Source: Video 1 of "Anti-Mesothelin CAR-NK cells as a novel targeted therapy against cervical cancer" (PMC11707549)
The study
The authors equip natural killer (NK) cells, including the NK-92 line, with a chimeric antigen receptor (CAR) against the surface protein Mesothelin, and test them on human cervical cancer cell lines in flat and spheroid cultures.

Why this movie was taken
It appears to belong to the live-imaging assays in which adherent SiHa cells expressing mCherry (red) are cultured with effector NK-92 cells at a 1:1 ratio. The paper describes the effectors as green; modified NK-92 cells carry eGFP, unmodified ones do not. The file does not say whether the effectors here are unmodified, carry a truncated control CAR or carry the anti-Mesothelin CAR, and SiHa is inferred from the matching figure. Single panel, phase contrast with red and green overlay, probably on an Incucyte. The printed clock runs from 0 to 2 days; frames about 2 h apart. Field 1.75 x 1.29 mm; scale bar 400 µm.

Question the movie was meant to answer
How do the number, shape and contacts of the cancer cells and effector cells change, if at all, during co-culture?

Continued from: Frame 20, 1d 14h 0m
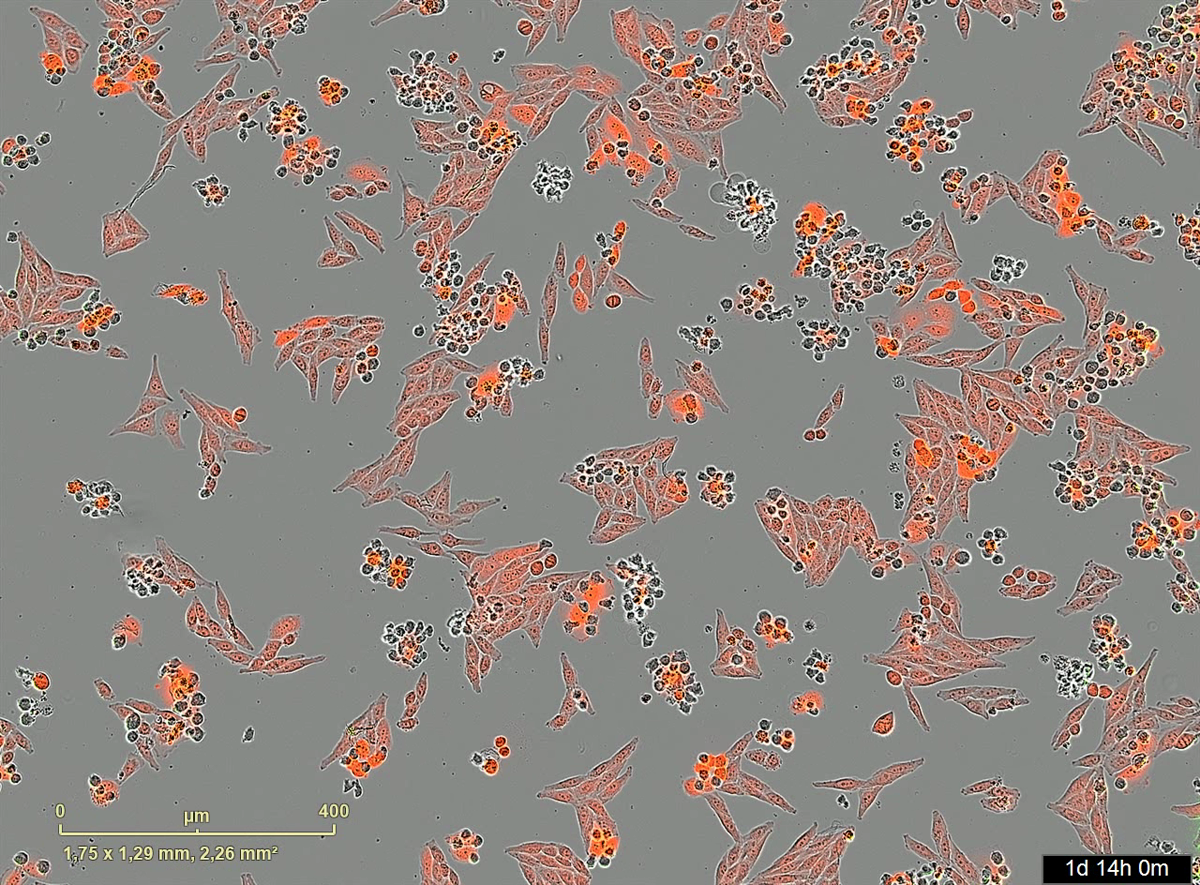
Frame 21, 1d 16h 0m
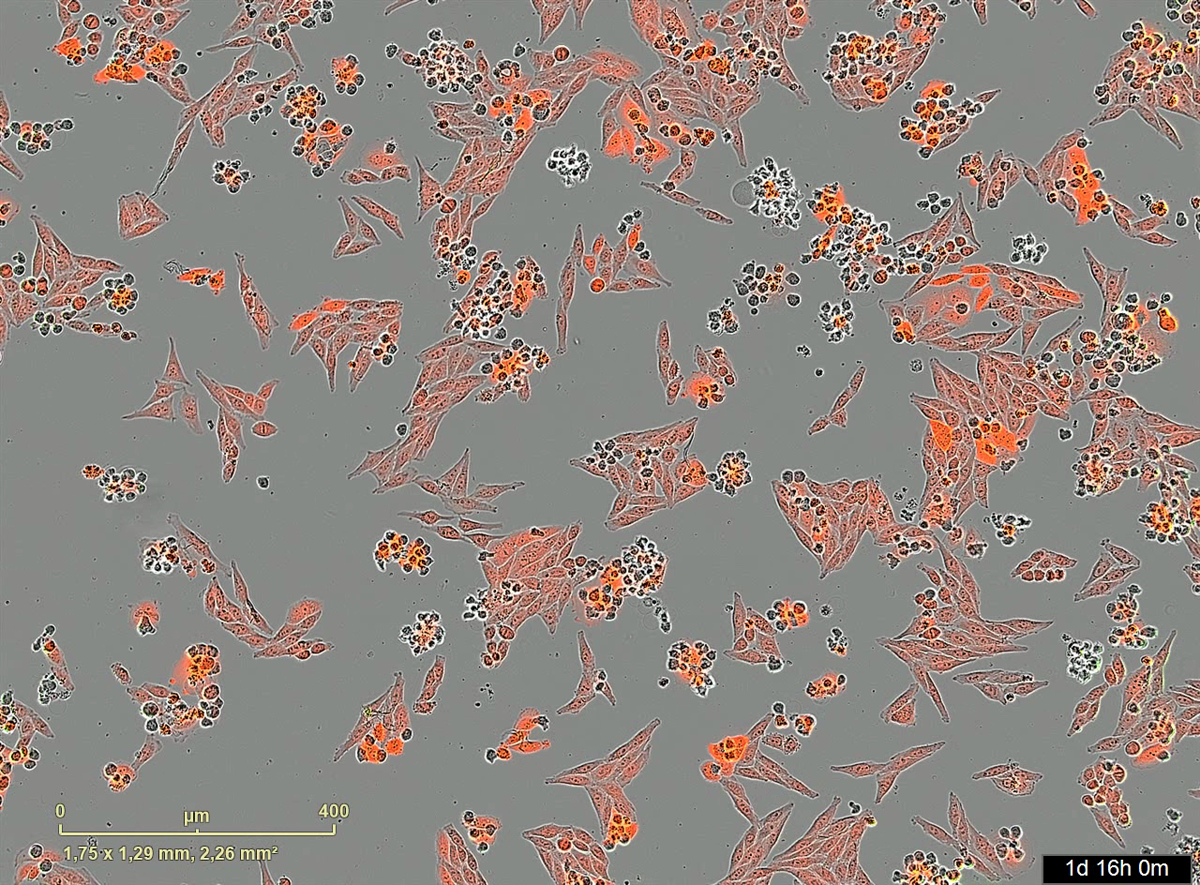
The cancer cells are regaining their spread shape in several places, even where presumed NK-92 cells touch them, so growth still dominates. The two small round cells at the end of an isolated spindle, probably daughters, flatten and lengthen, as expected when adhesions re-form after mitosis. In one large island, bright compact cells next to an effector open into spindles and polygons. In the island below it, bright mCherry-positive cells under a small effector group broaden into flat sheets with clear nuclei. This recovery weakens compaction alone as evidence of killing: many tight bodies were probably dividing, crowded or only temporarily contracted.

Attack remains possible elsewhere. One broad bright cell beside a rosette loses much of its open margin as round cells gather over it, consistent with contraction after recognition, but effectors could simply be covering it, and mCherry persists. The large clear blister also persists, without revealing which cell failed.

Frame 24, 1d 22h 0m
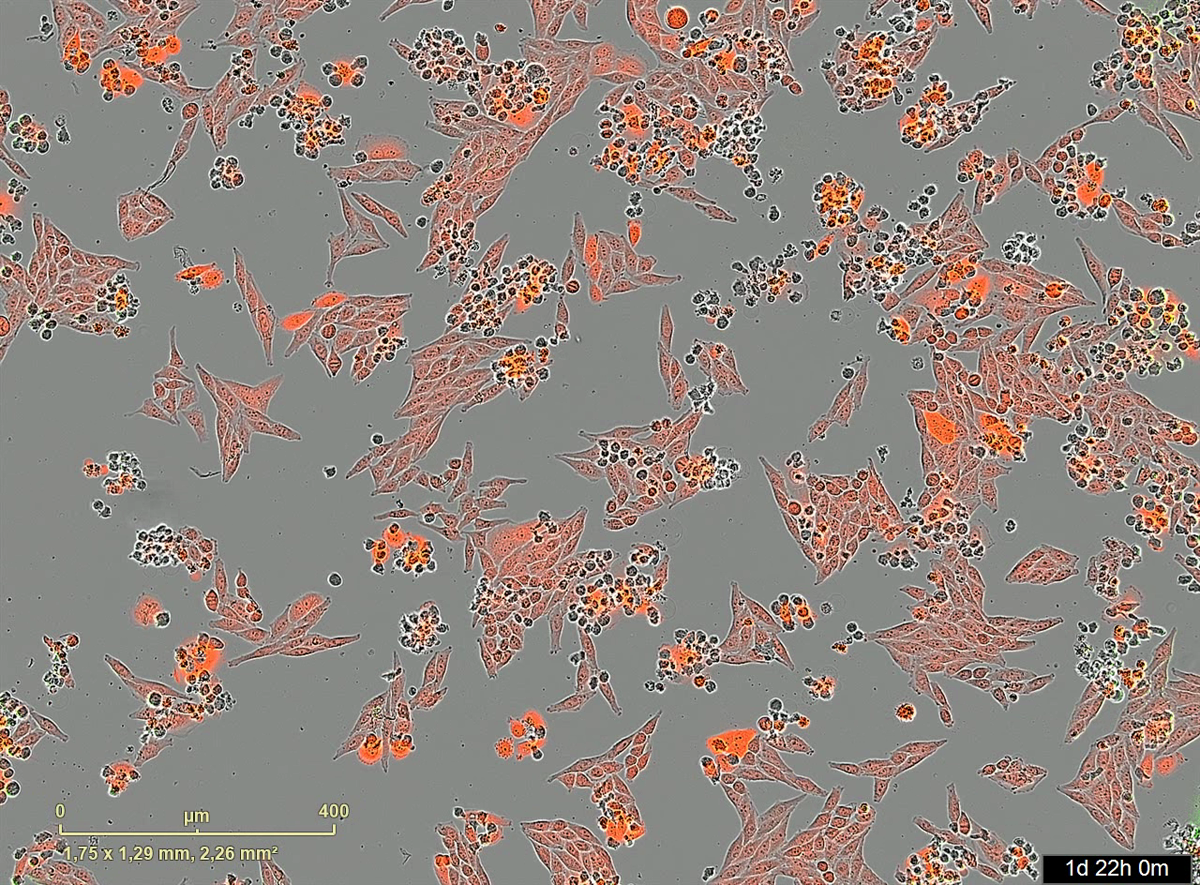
The cancer cells still expand, but attack now looks more likely in spots where the last recovery seemed reassuring. Of the two flat, bright cells in the lower island, the one under effectors stays broad until 1d 18h, then collapses by 1d 20h into a granular ball covered by round cells; its neighbour, largely free of them, stays flat. Bright cells in the island above also lose their broad margins as effectors gather, so their respreading was temporary. This contact-linked collapse fits caspase-driven contraction and detachment, although covering by effectors or mitotic rounding could contribute.

A smaller target loses its diffuse margin by 1d 18h and most of its bright mCherry by 1d 20h, beside a thin empty blister, consistent with lysis. Not every collapse follows visible contact: where two cells lie spread with no effector attached at 1d 18h, a single granular, bubbled mCherry-bright body lies alone at 1d 20h and does not respread by 1d 22h. Failed mitosis, spontaneous apoptosis or a brief attack between frames are all possible.

Meanwhile, a row of rounded cells flattens into a tight polygonal island, and a sparse spindle group rounds up, then becomes several smaller cells, probably daughters. The blistered rosette drifts into an effector-rich island and its blister disappears, probably by rupture or deflation. Killing remains patchy.

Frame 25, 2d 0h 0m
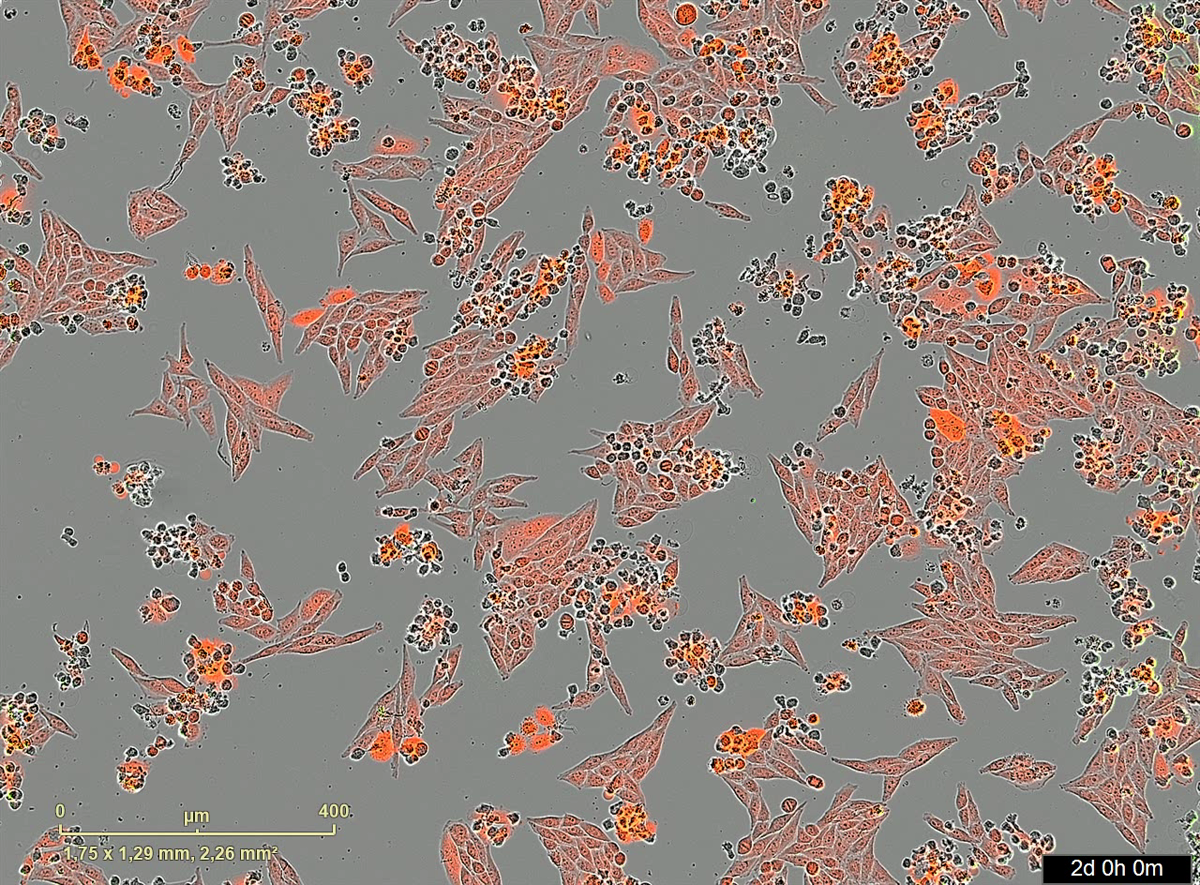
The cancer cells end the two days still dividing, and effector contact remains damaging only in places. Along the free edge of the large merged island, several pairs of small, round mCherry-positive cells now sit where broader cells lay, probably daughters that have not yet respread. A barred sphere inside the same sheet has also given way to ordinary neighbours. Area covered by mCherry-positive cells has risen from about 6% to 30% of the field since the start, early on through spreading and later mainly through growth.

Beside a group of spindle cells away from the large island, a broad, bright cell with effectors on it shrinks into a granular, mCherry-positive mass as round cells gather over it, again consistent with contact-triggered contraction. The collapsed target in the large island stays covered and mCherry-positive, so lysis is unproven, while its lightly touched neighbour remains flat. In the island above, a bright cell regains some margin, so contraction there was not uniformly fatal.

Presumed NK-92 clusters are larger but have not controlled this culture. Since no effector shows eGFP even now, they are most likely unmodified NK-92, so this is what native recognition achieves at one to one; it does not show that a CAR failed.

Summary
The cancer cells, probably SiHa, settle, spread, divide and join into epithelial islands, while presumed NK-92 cells crawl, cluster and repeatedly touch them. At 0 h most cancer cells are round and sparse. By 6 h many have flattened, probably through integrin adhesion and actin protrusion, and by 12 h tight groups are opening into pavement-like islands. Isolated cells divide from about 12 to 18 h: they round up, sometimes show a bar of probable chromosomes, split, and respread within about 2 to 4 h. By 1d 16h islands have thickened and merged, and division continues to 2 d.

The effectors form rosettes that enlarge and link through recruitment, division or both. Killing is patchy but real in places: one granular target loses its mCherry between 16 and 18 h and leaves an empty blister, and a rosette core goes dark between 1d 8h and 1d 10h while its crumpled remains stay attached, as expected of membrane failure after granule-mediated attack. From about 1d 6h more touched cancer cells contract into granular bodies that keep mCherry, so their death is unproven. Other touched cells stay spread, recover or divide, and growth outpaces the losses.

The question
The movie answers this largely. The cancer cells clearly increase and change from round cells (0 h) to spindles and polygons (18 h), then to crowded islands (1d 16h, 2d 0h); the mCherry-covered area rises from about 6% to 30% of the field, 2.6-fold of it after 12 h, when most cells have begun spreading. Effectors stay mostly round, but their clusters enlarge and contact more cancer cells (compare 18 h, 1d 6h and 2d 0h); the area of mCherry-negative round cells rises about threefold, a rough measure that misses effectors lying on cancer cells and may include some debris. Contact-linked losses at 18 h, 1d 8h, 1d 10h and 1d 20h show patchy killing, weakened by recoveries at 1d 16h and by one collapse with no effector attached at 1d 20h.

No effector shows eGFP, so these are most likely unmodified NK-92. In a companion recording of the same study with eGFP-positive effectors, apparently the same target line and a similar start, the mCherry area peaks near 10% at about a day and falls to about 8% by 2 d, so modified effectors held that culture back far more. Whether they carried the anti-Mesothelin CAR is not stated. Without a cancer-only culture, how far the effectors here slowed growth remains open.

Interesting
1. Unusually bright, broad cancer cells often lie beneath effector clusters, and several later contract. They could be more recognisable, perhaps through different adhesion or activating-ligand levels, or simply easier to notice. Mesothelin should matter little if these effectors lack a CAR. Confidence is low to moderate. Tracking contact and fate against early mCherry and staining for ICAM-1 and NKG2D ligands, with a neutral-label control, would test this.

2. Many rosettes keep an mCherry-positive core for a day or more, while a few lose it within one 2 h interval. A persistent core may hold living, resistant cells, or dying cells whose membrane still retains fluorophore; sudden loss probably marks the moment the membrane fails. Persistence and sudden loss are fairly certain; viability before loss is not. Adding caspase-3/7 and membrane-impermeant dyes, with confocal imaging of perforin and granzyme B, would separate these.

3. Some cancer cells divide while touching effectors, yet others contract. Contact may often fail to form a lytic synapse. Classical HLA class I is a less likely brake, because NK-92 cells are known to lack most of the KIR receptors that read it; loss of activating receptors is another candidate, since culture with SiHa lowers NKG2D, NKp46 and NKp30 on NK-92 cells [PMC4190300]. Confidence is moderate for the mixed outcomes and low for the cause. Calcium and CD107a imaging, with NKG2D or ICAM-1 blockade, would test it.

